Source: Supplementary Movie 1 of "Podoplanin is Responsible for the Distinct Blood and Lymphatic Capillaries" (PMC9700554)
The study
The authors culture human dermal blood endothelial cells (BECs) and lymphatic endothelial cells (LECs), alone or together, and ask how the two types interact. They also use RNAi against folliculin (FLCN) in BECs or podoplanin (PDPN) in LECs.

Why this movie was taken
It is a same-cell-type condition in a wound healing (gap) assay, with BECs on both sides. The matching figure labels them as luciferase-RNAi controls. One population carries a red dye and the other a green dye; colour shows only which side a cell came from. Cells were seeded in the two chambers of an insert on culture plastic (7000 per well) and left 24 h; the insert was then removed. Single panel, red side left, green side right. The text says imaging was hourly for up to 48 h; no clock is printed and the interval of this file is not confirmed. Scale bar 100 µm.

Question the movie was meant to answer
How do two differently dyed populations of the same cell type move over time, and how are they arranged relative to each other?

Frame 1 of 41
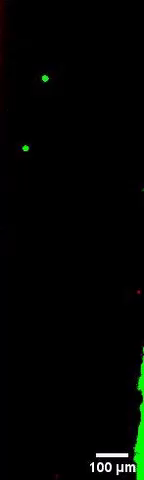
Dermal blood endothelial cells line vessels as a single layer, joined by VE-cadherin junctions and anchored to matrix by integrins. When a sheet gains a free edge, its border cells are known to polarise, extend Rac-driven lamellipodia and pull on the substrate. Cells behind follow through their junctions, and proliferation may add cells later. Where two endothelial fronts meet, contact usually slows protrusion and new junctions can form. Here BECs probably face BECs, both luciferase-RNAi controls, so the dyes report only chamber of origin. The experiment asks how far each population advances and whether like cells stop at a border, interlock or mix, a baseline for BEC–LEC pairings.

At present the two populations are still separated by nearly bare plastic that spans the whole 450 µm field, as expected soon after insert removal. The true gap is at least that wide, because the left-chamber front is still outside the field and gives only a faint haze at its border. The right-chamber sheet just enters the field along its lower part, with a fairly straight, slightly scalloped margin that suggests the barrier's imprint with little invasion yet. The saturated dye hides individual cells and junctions. Two compact, round bodies about 20 µm wide carry the right-chamber dye yet lie near the opposite side; they are probably detached cells displaced during insert removal, since they show no spreading that would suggest migration.

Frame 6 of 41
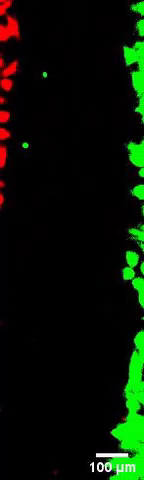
Both BEC populations have begun invading the free plastic, which fits border cells polarising once the barrier is gone. The two stationary round bodies act as landmarks showing that this is cell movement, not sideways field drift. The foremost right-chamber cells advanced about 70 µm, or 14 µm/h if frames are hourly. The left-chamber cells entered later, with leaders about 60 µm into the field, leaving roughly 320 µm between the opposing leaders near the top.

The fronts have become ragged. Right-chamber cells push out as a pointed wedge low in the field, its tip slowing by the end, while slits open between the cells behind it. Elsewhere, neighbours advance as separate bodies or small clusters. This suggests uneven traction with loosened junctions, though thin, dim contacts could escape detection. No left-chamber cells have entered the lower half, perhaps because of local density or framing.

The upper round body has shrunk and neither has spread, favouring dying cells over migrants.

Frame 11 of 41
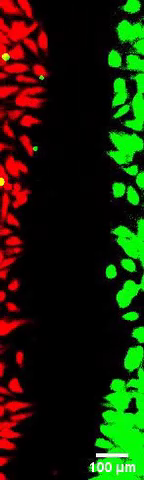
Both BEC fronts are still closing on each other without meeting, and rows of cells now follow the leaders, so invasion is no longer limited to the border. The left-chamber leaders advanced about 85 µm and the upper right-chamber leaders about 45 µm, narrowing the gap to roughly 190 µm near the top. Many left-chamber cells are elongated along the direction of travel with tapered fronts, which fits persistent, polarised crawling. Dark spaces remain between cells, yet neighbours keep pace, perhaps through thin contacts the dye misses or through crowding from behind. In the lower right sheet, neighbours have caught up with the wedge.

Left-chamber cells now also occupy the lower half, so their earlier absence reflected delayed arrival.

The round bodies no longer serve as fixed landmarks: as left-chamber cells reached them, the lower was displaced about 30 µm forward and the upper slightly back, probably passively. Other compact, double-signal bodies among left-chamber cells are likely debris overlying them, not mixing.

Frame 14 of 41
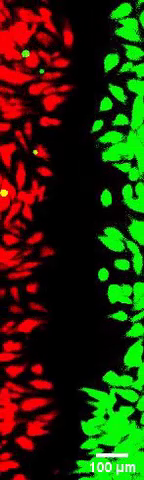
The left-chamber BECs now advance faster across the whole front. Their upper leader gains about 75 µm in three frames, roughly 25 µm per frame against 17 before, and lower leaders gain about 65 µm. The right-chamber front stays uneven: a tapered cell at the upper corner of the dense lower sheet and a cell leaving an upper cluster each extend about 70–80 µm, while other border cells move only 10–25 µm. This suggests that individual cells differ in polarity, traction or release from neighbours.

The fronts remain apart, about 80–90 µm at the closest points but still about 250 µm in places, so contact inhibition is untested. The upper right-chamber cluster has separated into single bodies and more clefts open in the lower sheet, so cells are spacing out as they invade. Whether adhesion has weakened is not shown, because this dye's display cuts off dim, thin margins that could still touch.

The two small displaced bodies barely move forward as left-chamber cells pass them, whereas a larger one rides forward with the cells. This supports debris being overtaken or carried passively, not mixing.

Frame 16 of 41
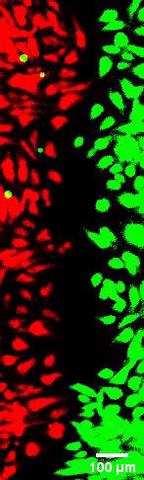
Both BEC sheets are still invading, and the right-chamber cells are now nearly keeping pace. Left-chamber leaders gain about 40–60 µm in two frames, close to their earlier rate. Several right-chamber leaders gain 40–55 µm, though the upper point of the lower sheet advances only about 25 µm. The closest opposing cells are now roughly 30–50 µm apart, near the top and beside that lower sheet. No clear contact shows, although thin lamellipodia could already touch unseen. Elsewhere, 100–200 µm of plastic remains.

Cell shape stays changeable: a lone right-chamber leader and two lower left-chamber cells become compact while others remain tapered. They may be retracting protrusions before turning or rounding before division, but no daughters confirm the latter. More separate cells emerge from the upper right cluster, so its cells keep spacing out toward the free plastic.

One small round body gains left-chamber signal only when a left-chamber cell reaches it, and another loses it as its cell moves ahead. This strongly supports overlying debris rather than dye exchange or mixing.

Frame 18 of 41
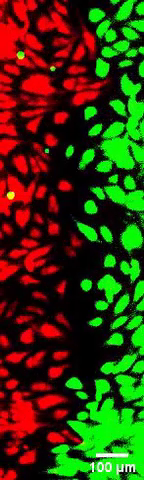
The two BEC fronts are now interlocking and probably making first contact. Near the top, tapered left-chamber cells gain about 60 µm and wedge between right-chamber cells, passing the foremost right-chamber cell just below. In the lower field, a left-chamber tip meets the dense right-chamber sheet with slight signal overlap, suggesting touch rather than proven junction formation. About 60–120 µm of plastic remains in the lower middle.

Advance varies locally. One lone right-chamber leader moves about 25 µm, then barely advances while still some 25 µm from the opposing left-chamber cell, which shifts sideways along the border. Unseen lamellipodial contact could explain this, as could ordinary turning. The lower right-chamber sheet edge gains only about 10–20 µm, so the earlier near-matching of speeds does not hold there.

One lower left-chamber cell, compact previously, is replaced by two adjacent bodies that then separate. Division is likely, though two overlapping cells moving apart remain possible.

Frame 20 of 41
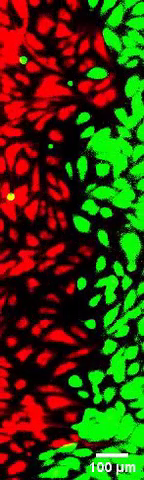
The BEC fronts are changing from open invasion to a negotiated border. Where opposing cells lie close, advance largely stops: in the upper middle, leaders from both sides gain under about 15 µm, and two right-chamber cells lengthen parallel to the border, one sliding about 60 µm along it. This fits contact repressing forward protrusion and redirecting polarity, although crowding could do the same.

Where plastic remains in the lower middle, left-chamber cells still gain 40–60 µm while right-chamber cells stall or draw back slightly, so the gap narrows to roughly 50 µm.

Interlocking continues locally. Near the top, a right-chamber cell lengthens and slides about 25 µm between left-chamber cells, which advance past it. Low in the field, the signal overlap persists and lengthens to about 45 µm as a faint left-chamber process enters a cleft in the opposing sheet. This strengthens the case for touch or cell overlap, but junctions remain unproven.

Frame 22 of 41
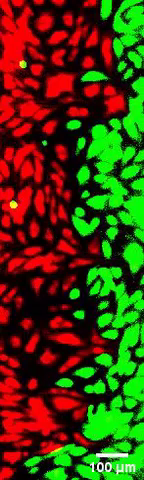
The BEC border is being renegotiated, with neither population winning everywhere. Near the top, left-chamber cells advance about 20–30 µm as the right-chamber edge retreats about 30 µm. The dense lower right-chamber sheet also pulls back by about 30 µm, mostly in the first frame. This fits contact-triggered retraction or pushing by opposing cells, but contact itself stays unproven.

Where room remains, right-chamber cells in the lower middle regain about 20–40 µm, so their earlier stall was temporary. Just below, left-chamber leaders gain 50–60 µm and slot between right-chamber cells, deepening the interlock. In the middle, left-chamber cells are packed lengthwise along the border, supporting polarity redirected by contact or crowding.

At the bottom, the overlapping signal shifts about 40 µm with advancing right-chamber cells, while the left-chamber process in the cleft shortens. This suggests sliding cell overlap more than a fixed junction. A V-shaped right-chamber front cell is probably two neighbours touching.

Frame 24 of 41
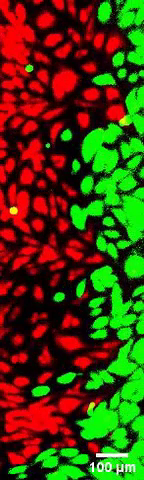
The BEC border is becoming a mosaic of deep streams and stalled contacts, with no sealed seam. Low in the field, two right-chamber cells keep crawling one behind the other along a cleft among left-chamber cells, gaining about 55–70 µm with little slowing. Just above, thin left-chamber cells extend about 40 µm toward the right-chamber sheet. Proximity therefore does not stop every cell; free space probably helps keep these polarised.

Contacts look short-lived. The bottom overlap is gone after one frame, while two new ones appear and grow to about 30 µm: one beside a left-chamber leader that stops advancing and slips sideways about 25 µm, the other on a finger of the dense lower sheet. This fits cells riding over each other, though debris or engulfed material could look similar.

That sheet regains about 20 µm, so its retreat was temporary. At the top, left-chamber cells still gain about 30 µm as a right-chamber intruder backs out. The V-shaped body separates, supporting two touching neighbours.

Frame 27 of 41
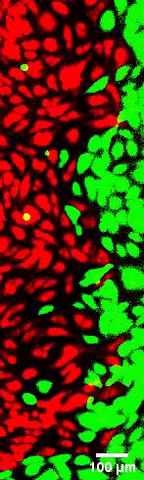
The BEC border is now changing mainly by cells slipping past one another. The left front still creeps ahead by about 15 µm, roughly 5 µm per frame against 10–20 before contact, while the right front is almost still except low in the field, where it gains about 10 µm. In the upper middle, two right-chamber cells and a left-chamber neighbour stream about 65–70 µm along the border in parallel, so contact or crowding seems to redirect crawling without stopping it, whichever chamber a cell came from.

Mixing deepens both ways. In the lower middle, a left-chamber cell moves roughly 75 µm, overlaps a right-chamber cell for a frame, then lies wedged between such cells, which fits crawling over or under. In the middle, a right-chamber cell detaches as its sheet recedes about 35 µm, and a dim left-chamber cell occupies the opening behind it.

In the lower cleft, the first right-chamber cell slows after gaining about 30 µm while its follower gains nearly 70 µm, perhaps because free space ahead is running out.

The overlap on the lower finger largely fades, favouring brief contact, whereas the upper one persists beside a left-chamber cell that stretches, possibly through adhesion.

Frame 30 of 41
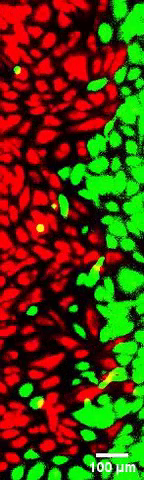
The BEC border is still remodelling by cells exchanging places, with no sign of a stable seam. In the lower cleft, the leading right-chamber cell reverses and drifts about 25 µm back while overlapping a left-chamber neighbour, and its follower crawls on past it, gaining about 55 µm. This weakens my suggestion that lack of space stopped the leader; local contact or lost polarity fits better.

Nearby, a small left-chamber cell slips from between its neighbours and moves about 65 µm, mostly early, while the tip of a left-chamber finger gains about 40 µm as the cells behind separate.

The persistent upper overlap disappears as its left-chamber cell withdraws about 45 µm, arguing against lasting adhesion. New overlap in the middle, where a dim left-chamber cell meets a right-chamber one, and a lengthening streak lower down fit cells sliding over or under each other.

A tailed right-chamber body becomes a spindle and a small round piece, which could be separating cells, a shed fragment or unequal division.

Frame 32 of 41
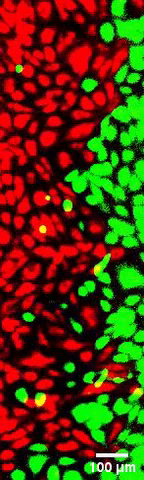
The BEC border is still reorganising locally, and in its upper and middle parts it now shifts slowly in the left population's favour: left-chamber cells there gain about 5–10 µm in two frames while right-chamber cells in the middle drift back about 10 µm. In the middle, a dense right-chamber block loosens into separate, elongated cells while its leading tip draws back about 20 µm, so the population can give ground and spread out without opening a bare gap. Low in the field neither front moves clearly.

Detached right-chamber cells behave differently. One small cell in the lower middle moves about 40 µm further among left-chamber cells, but two others round up: the upper spindle drifts about 25 µm as it compacts, and the middle one shortens from about 70 to 40 µm. They may be losing polarity once surrounded; rounding before division is possible, but no daughters appear.

In the lower cleft, left-chamber signal replaces much of a right-chamber cell's area, leaving thin right-chamber strips, which suggests sliding over or under. Deep in the left population, double signal spreads across one right-chamber cell, consistent with growing overlap, though uptake of material cannot be excluded. Two small right-chamber bodies shrink, perhaps fragments or dying cells.

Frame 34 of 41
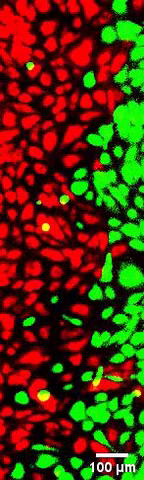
The BEC border is still loosening and interweaving. In the middle, the projecting tip of the right-chamber block retreats about 15–20 µm and breaks into separate rounded cells. A left-chamber cell crawls about 40 µm into an opening in that block, overlapping a right-chamber neighbour for one frame. Cells thus seem to enter where neighbours part, whichever chamber they came from.

Just below, the mid-border overlap vanishes within one frame as its right-chamber cell draws back and stretches to about 90 µm along the border, another sign that such contacts are short-lived. Two nearby right-chamber cells also retreat, yet isolated ones still migrate: one moves about 35 µm deeper into the left population and another extends a thin process.

Deep in that population, a left-chamber cell reorients around a nearly stationary double-signal body, which favours overlap over uptake. A small body elsewhere loses left-chamber signal as it leaves a cell, supporting overlay. Overlap in the lower cleft persists, so some cells stay stacked longer.

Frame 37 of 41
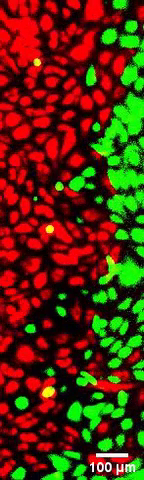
The BEC border keeps remodelling by cells sliding along and across one another, while its upper and middle parts keep creeping toward the right-chamber side: left-chamber cells near the border gain about 5 µm over three frames and their right-chamber neighbours give about 7 µm. Low in the field there is no such shift. In the upper middle, a left-chamber cell moves about 60 µm along the flank of a right-chamber block. Its signal overlaps the block for two frames, then it reappears as a thin strip against the edge, which fits passing partly under or over neighbours. Just above, two right-chamber cells stretch toward a third and draw into a compact cluster, perhaps through transient adhesion, and then begin overlapping another left-chamber cell.

The mid-border overlap, which I called short-lived, returns and spreads over most of the stretched right-chamber cell, which becomes Y-shaped. Contacts can therefore recur and grow, although stacking does not prove a junction. In the lower cleft, a thin right-chamber cell pivots around its overlapping end.

Among isolated right-chamber cells, the upper one elongates almost in place, whereas a lower spindle compacts while moving about 40–50 µm, so shape alone does not predict migration.

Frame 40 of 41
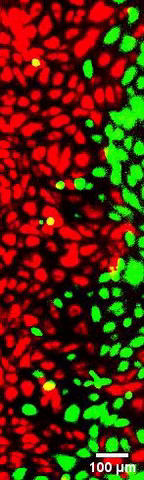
The BEC border ends the interval as a loose mosaic, still exchanging contacts and with no stable seam. The right-chamber block in the upper middle comes apart. Its pointed edge draws back about 45 µm, largely because a small cell detaches early and stays in front, while clefts open among the cells behind. This fits my suggestion that clustering there was transient. Along that edge, overlap with a left-chamber cell thins to a rim without disappearing.

Other stacked contacts also change. The Y-shaped mid-border overlap contracts into patches with left-chamber signal visible between them, suggesting the upper cell withdrew or slid. In the lower cleft, the double signal fades as the pivoting right-chamber cell crosses a same-dye neighbour, so even that longer-lived stacking was reversible. New overlap appears above the mid-border.

Isolated right-chamber cells drift only about 15–25 µm, one lengthening again after compacting. They remain motile among left-chamber cells, probably limited by crowding. Upper and middle left-chamber cells still gain about 8 µm as right-chamber cells give about 6 µm, so the slow shift of the border continues there, while the lower fronts stand still.

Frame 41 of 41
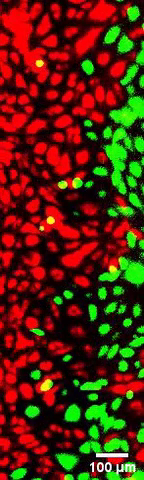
The BEC border ends the movie still exchanging contacts, while both fronts nearly stand still over this last frame, moving about 1 µm or less on average. In the upper middle, the right-chamber block separates further. A cell parts from its upper flank and narrow gaps open along its lower part, while the overlap rim disappears and leaves the left-chamber cell beside the edge. That contact was therefore reversible too. The mid-border overlap also shrinks to a small patch, while left- and right-chamber signals overlap more just above it.

Nearby, a round right-chamber cell shifts about 10 µm toward a left-chamber neighbour and gains its signal on the facing side, as expected if one slides over the other. In the lower cleft, the pivoting right-chamber cell now lies along its same-dye neighbour. Most isolated right-chamber cells move about 10 µm or less.

Overall, these like cells close most of the gap, then interlock and partly mix, and the left population slowly gains ground along the upper and middle border. Contact or crowding probably slows and redirects them; stable junctions remain unproven.

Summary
Blood endothelial cells given a free edge polarise and crawl into open space, with followers and probably crowding behind them. Times assume hourly frames, which is unconfirmed. At frame 1 nearly bare plastic fills the 450 µm field, so the gap is at least that wide. Both populations invade by frame 6 (about 5 h) as ragged fronts of separate cells and clusters. Left-chamber cells enter later but then advance faster, averaging about 15–20 µm per frame against 5–10 for the right until about frame 14; by frame 16 the two nearly match. Opposing cells come within 30–50 µm by frame 16, and first touch is probable by frame 18 (about 17 h). By frame 24 most of the gap is filled. Cells then slow to about 5 µm per frame or less, turn along the border, retract or slip past neighbours, consistent with contact inhibition or crowding. The border still drifts: between frames 24 and 41, left-chamber cells near its upper two-thirds advance about 45 µm while right-chamber cells there recede about 25 µm. In the lower third both fronts push about 25 µm into each other. Motion almost stops in the last frames, and no sealed seam appears.

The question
The movie answers this partly. Two fronts of presumed BECs converge (frames 1–16), meet unevenly (frames 18–24), then form an irregular, interlocking border with limited mixing. Unlike cells make up about 13% of a right-chamber cell's nearest neighbours at frame 18 and 45% at frame 41; for left-chamber cells this rises from 10% to 22%. Most left-chamber cells therefore stay with their own kind. Single right-chamber cells lie up to roughly 180 µm inside the left population, and fewer left-chamber cells enter the other side (frames 24, 32 and 41). Like cells neither stop at a sharp line nor mix completely. The arrangement is clear, but its cause is not: saturated dye hides junctions and thin protrusions, the interval is unconfirmed, the cell pairing is likely but not printed in the file, and one field cannot show whether this differs statistically from other pairings.

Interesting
First, supposedly identical populations behave unequally: the left advances farther and the right later gives ground. In the paper's LEC–LEC movie the left population is also the faster one, but not in its BEC–LEC movie, so dye alone does not explain it. In colliding epithelial sheets of one cell type, the denser or wider sheet displaces the other until the border stops (PMC9276766). Here a density difference is therefore a good guess, as are proliferation or dye toxicity. Those epithelial sheets did not mix, whereas these endothelial cells do. I am fairly sure of the asymmetry, but not its cause. Swapping dyes and chambers, matching density and counting nuclei would test this.

Second, dye overlaps appear, grow and vanish (frames 18–41), suggesting that endothelial cells crawl over or under each other without durable adhesion. Reversibility is clear; stacking is likely, although debris or uptake explains some spots. Confocal z-stacks with membrane and VE-cadherin reporters could separate these.

Third, right-chamber cells become separated inside the left population. Some crawl in, while others may be left behind as their sheet retreats. The right sheet's apparent loosening is weaker evidence. Its stained area falls by more than 40% from frame 24 to 41 while the number of stained bodies stays near 80, and a similar fall occurs in the LEC–LEC movie, where the right front barely moves. Dye fading or display cut-off probably contributes, so weaker cohesion is only a possibility. Nuclear tracking, a stable membrane label and VE-cadherin perturbation would test this.

